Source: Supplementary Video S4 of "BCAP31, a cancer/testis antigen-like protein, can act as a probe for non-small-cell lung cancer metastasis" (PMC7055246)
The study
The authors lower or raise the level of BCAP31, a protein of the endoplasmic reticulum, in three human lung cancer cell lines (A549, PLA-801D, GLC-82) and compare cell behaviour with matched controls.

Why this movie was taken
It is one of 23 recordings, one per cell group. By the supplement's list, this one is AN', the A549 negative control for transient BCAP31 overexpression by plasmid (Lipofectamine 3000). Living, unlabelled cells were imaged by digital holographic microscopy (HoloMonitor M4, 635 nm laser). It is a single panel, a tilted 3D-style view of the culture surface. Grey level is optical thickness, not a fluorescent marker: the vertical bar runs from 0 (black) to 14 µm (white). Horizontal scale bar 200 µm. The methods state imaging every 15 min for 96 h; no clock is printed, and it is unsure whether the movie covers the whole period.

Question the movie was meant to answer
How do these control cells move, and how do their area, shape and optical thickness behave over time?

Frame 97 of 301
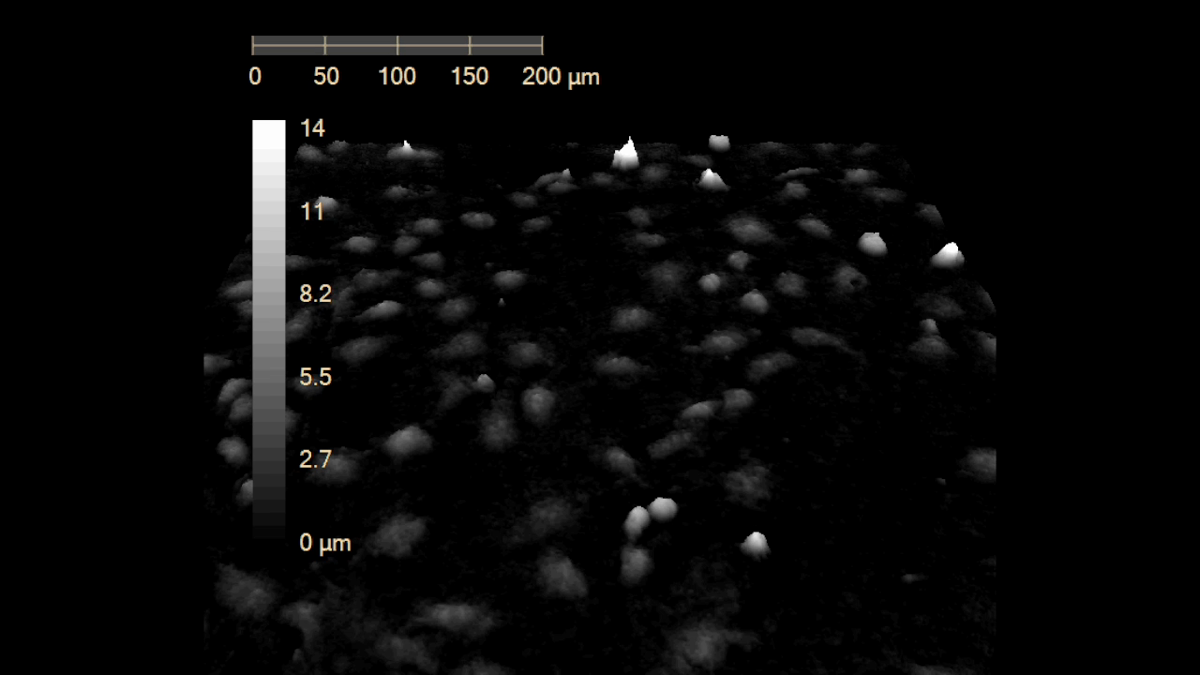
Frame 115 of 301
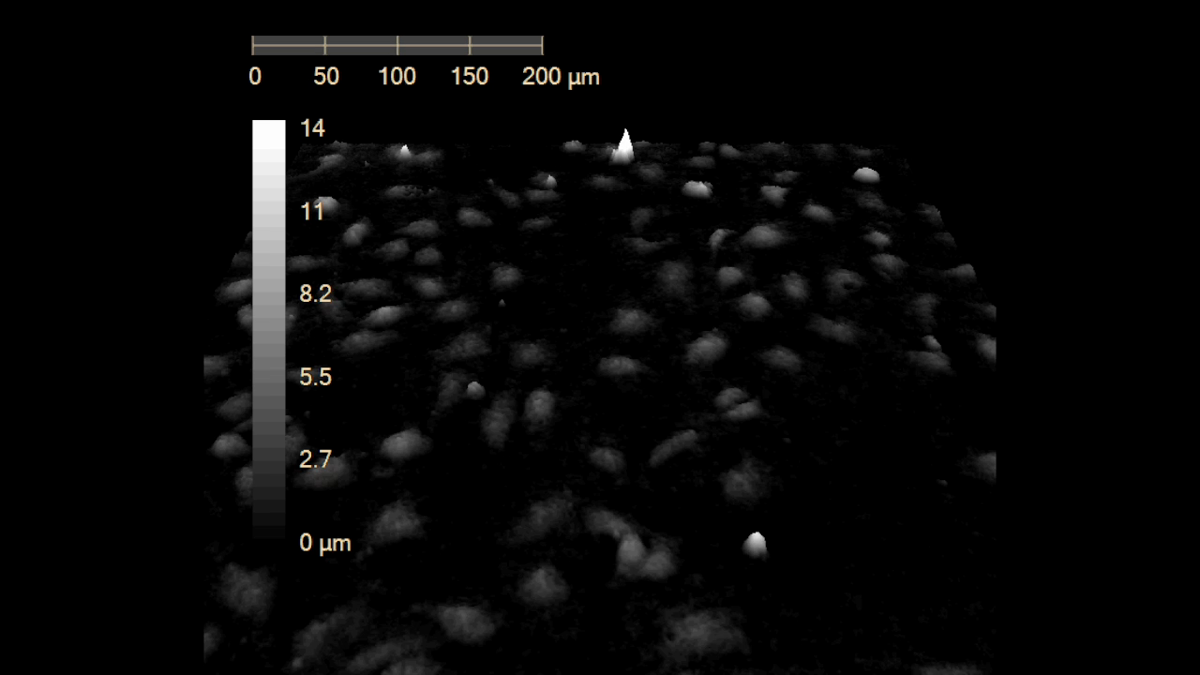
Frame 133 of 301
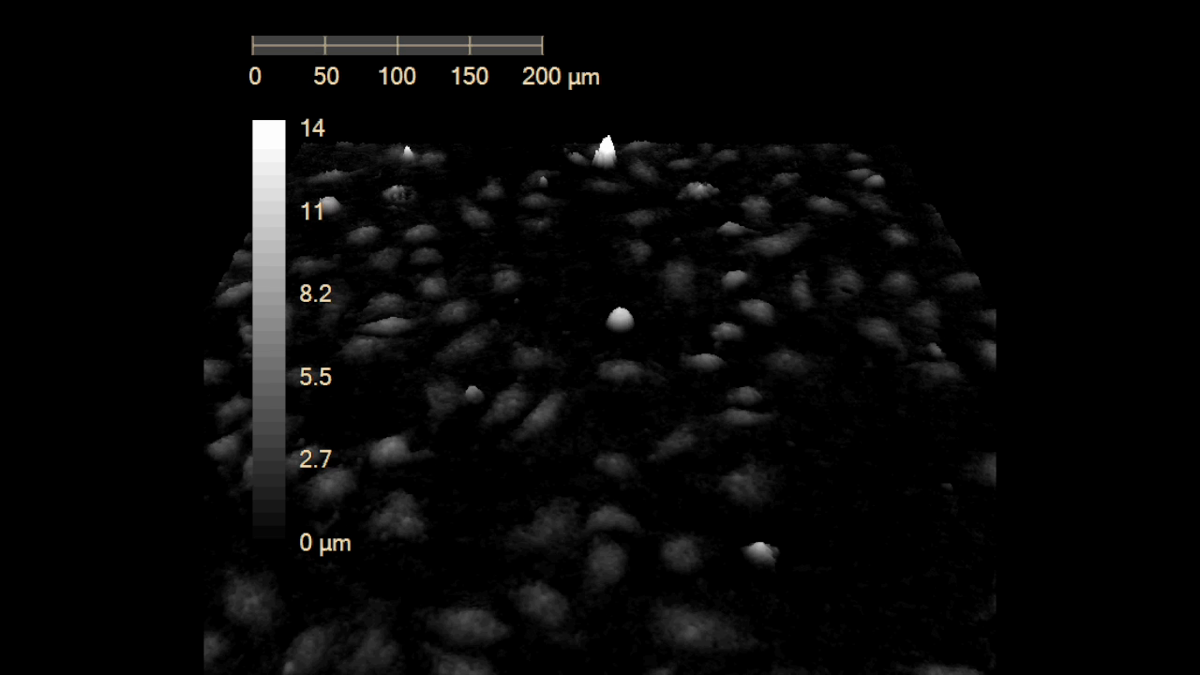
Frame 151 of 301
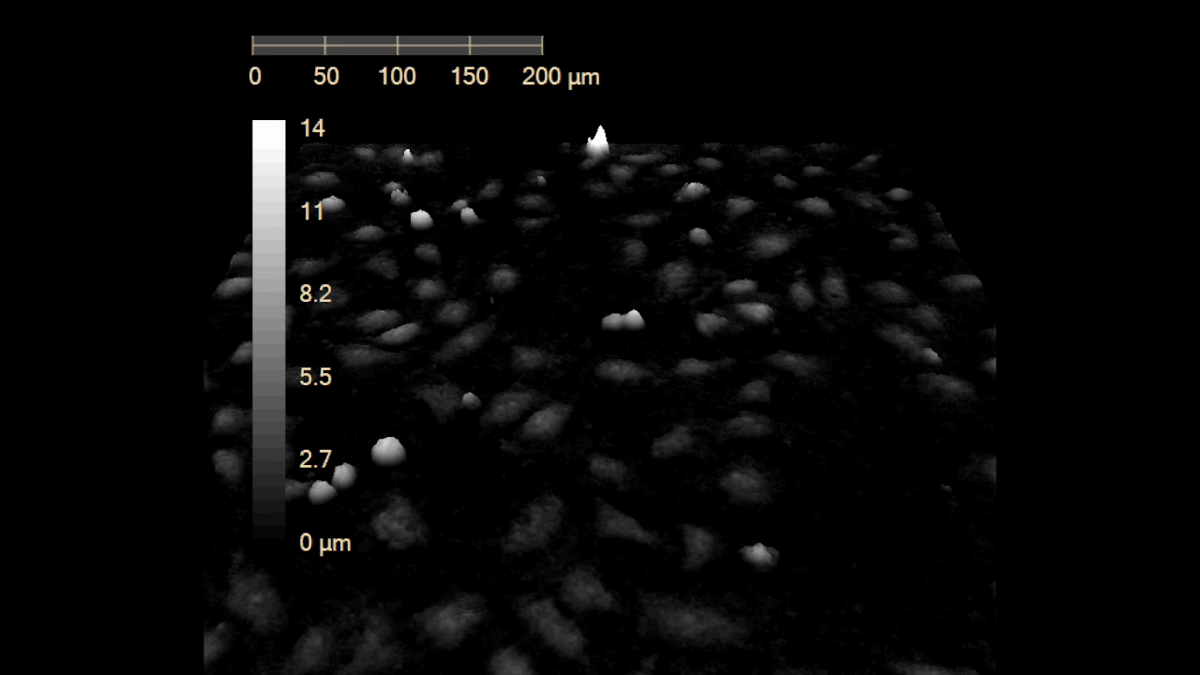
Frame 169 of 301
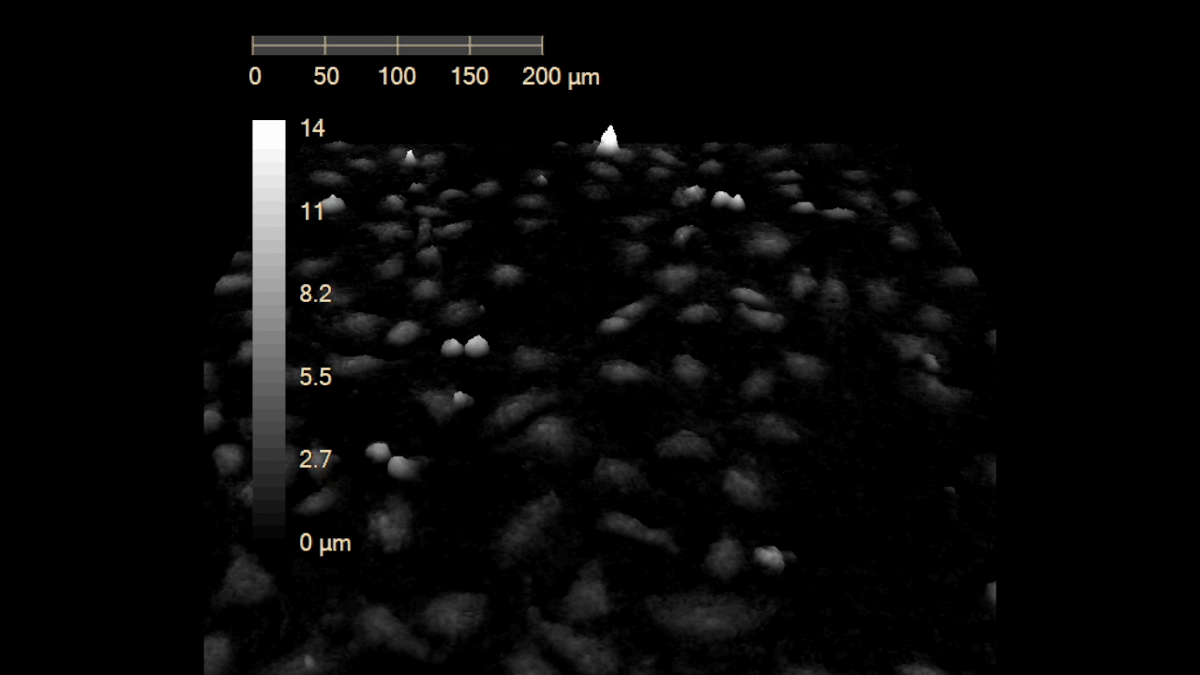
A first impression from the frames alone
Two neighbouring cells align, turn together for much of the movie, then lose the alignment when one divides. Two low cells come to lie side by side around frames 97-121. They appear to turn together from steep to diagonal to nearly flat axes, staying parallel and close through about frame 232. The upper-left partner then seems to be the one that cleaves into two spheres by frame 241. The remaining partner changes from elongated to broad and rounded by frames 258-275. My earlier note called their contact brief because a gap appeared at frame 133, but the pairing itself lasted much longer. Known routes to such alignment include weak cell-cell adhesion, contact guidance by a neighbour's edge and shared deposited matrix; which one acts here is inference. The loss of elongation after the partner divides suggests the neighbour helps maintain polarity, but one case cannot show cause.

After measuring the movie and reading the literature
Two touching lung cancer cells turn together
Two lung cancer cells came side by side, turned about 55 degrees together, and one became round after the other divided, but cells beside 26 checked divisions in six films lost no more elongation than comparable cells with no division nearby.

The causal half of the finding failed its test. I selected divisions from crops of the dividing cell alone, without reference to neighbour outcomes, and kept 57 of 64 candidates in six movies. Thirty-five elongated neighbours of 26 divisions changed aspect ratio by -0.085; controls of the same starting elongation changed by -0.092 (p=0.55). Nine partners aligned beforehand changed by -0.143 against -0.085 (p=0.32). The focal pair is in that set, so the measurement sees such a fall. Earlier, looser analyses leaned towards an effect, but they counted bright objects that often did not divide. Nine aligned cases leave a moderate effect possible.

The observation itself is real. The film is a slide show of 51 distinct images. In all of those concerned I followed the two cells after converting the tilted view to an approximate top view. They begin apart and come together, so they are not sisters born in the film. In 13 of 13 images from u15 to u27 their axes agree within 11 degrees while both swing about 55 degrees; an automatic tracker gives 53 and 57 degrees. The upper-left cell rounds at u39 and cleaves by u40, and the survivor falls from an aspect ratio of about 1.8 to about 1.25.

One correction: the pairing was interrupted. At u27-u30 the lower-right cell was nearly round (1.11-1.33) beside a clearly elongated partner, then lengthened again. It rounds without any division next to it.

Lying parallel is common among close neighbours. At 25-35 um spacing alignment is 0.31 here, 0.20 in AN and 0.22 in AO, but absent in untreated A549 (-0.003). A simple non-overlap null gives nearly nothing at that spacing, though it explains much below 25 um. Turning together is not common: contacting pairs co-rotate no more than distant pairs in four of four movies. This pair is a clear single case, and other individual pairs reach the same correlation. Cause and mechanism are untested, because optical thickness shows neither adhesion nor actin nor matrix.

The source paper plots migration of chosen cells and pooled area, irregularity and thickness, not axes or neighbour pairs. Alignment of elongated neighbours is established, nearest in PMC10372565, also PMC11459176 and PMC12193095. I conclude: a genuine pair event of a known kind, ordinary close-neighbour alignment, and no evidence that a partner's presence maintains elongation. More aligned pairs around divisions in untilted holograms would settle what remains.

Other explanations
1. Partner maintains elongation and its division removes it. For: timing within 1-3 images; my looser first analyses leaned this way (-0.245 against -0.147, n=36; -0.17 against -0.09, n=16), and 7 of 7 of that list that I judged by eye, outcomes known, to be clear divisions fell in AR. Against: with divisions selected without neighbour outcomes the excess vanished. About 0.08.
2. B broadens by growth or nearing mitosis. For: area 520 to 932 um2. Against: AR and area uncorrelated (r -0.035 to 0.008); B does not divide by the end. About 0.3, compatible with the best explanation.
3. Body exclusion alone gives the alignment. For: at <25 um the null reaches 0.32-0.52 and exceeds observed in two movies; that null is crude, as many observed ellipses overlap (29 of 69 in main). Against: at 25-35 um the null is about 0-0.07, observed 0.14-0.37 in three movies. About 0.25.
4. Active co-rotation by a contact coupling. For: this pair (r 0.96). Against: over 3-image steps contacting pairs show r 0.007, -0.045, -0.043, 0.060 (39, 27, 36, 33 pairs), no more than distant pairs; main is -0.08 without the focal pair. About 0.1 for this pair.
5. Shared matrix or substrate track. For: cannot be excluded. Against: no sustained alignment beyond 35-45 um. About 0.1.
6. Tilt or tracking error. Persists after rectification and with two trackers. <0.05.

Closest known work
Nearest: PMC10372565 (opened, passages): elongated fibroblasts at high density align locally; modelled as deformable ellipses with contact-range interaction and shape-dependent division; alignment worsens with density. Same: short-range alignment. Differs: ridged substrate, no pair followed through a partner's division.
PMC11459176 (opened, passages): simulated near-confluent monolayer, friction and motility give local nematic order among neighbours; no experiment, no division test.
PMC12193095 (opened, passages): takes neighbour alignment of elongated confluent cells as established; model.
PMC5507894 and PMC5431842 (abstracts only): cell-shape and contact-inhibition model; interphase neighbours orienting a mitotic cell.
Left as new: a measured short alignment range in sparse A549 cultures (2 of 3 other movies plus main) and a null result for elongation after a neighbour's division. No paper with either was found in open titles and abstracts.

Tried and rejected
Sister origin within the record. Tilt artefact. Threshold artefact. Larger area meaning lower AR as a rule. Co-rotation as a population rule: no excess in 4 of 4 movies. Brightness alone as a sign of mitosis: viewing 16 events showed several with no division visible, so the early event studies are superseded. The checked set keeps 57 of 64 candidates. A first strict run had 13 neighbours (0.007 against -0.070) but its 40 um limit excluded the focal pair at 42.7 um, so limits were widened to 48 um for events and controls alike. That run also had 3 aligned partners with -0.453 against -0.250 (p=0.11), which leans the other way. Automatic long-run pairs as replicas: three viewed, mixed quality. Distant-pair alignment is not exactly zero: -0.083 to 0.090 at 45-80 um, and S2 and S5 keep a small horizontal bias of about 0.15. Checks partly failed and were rerun.

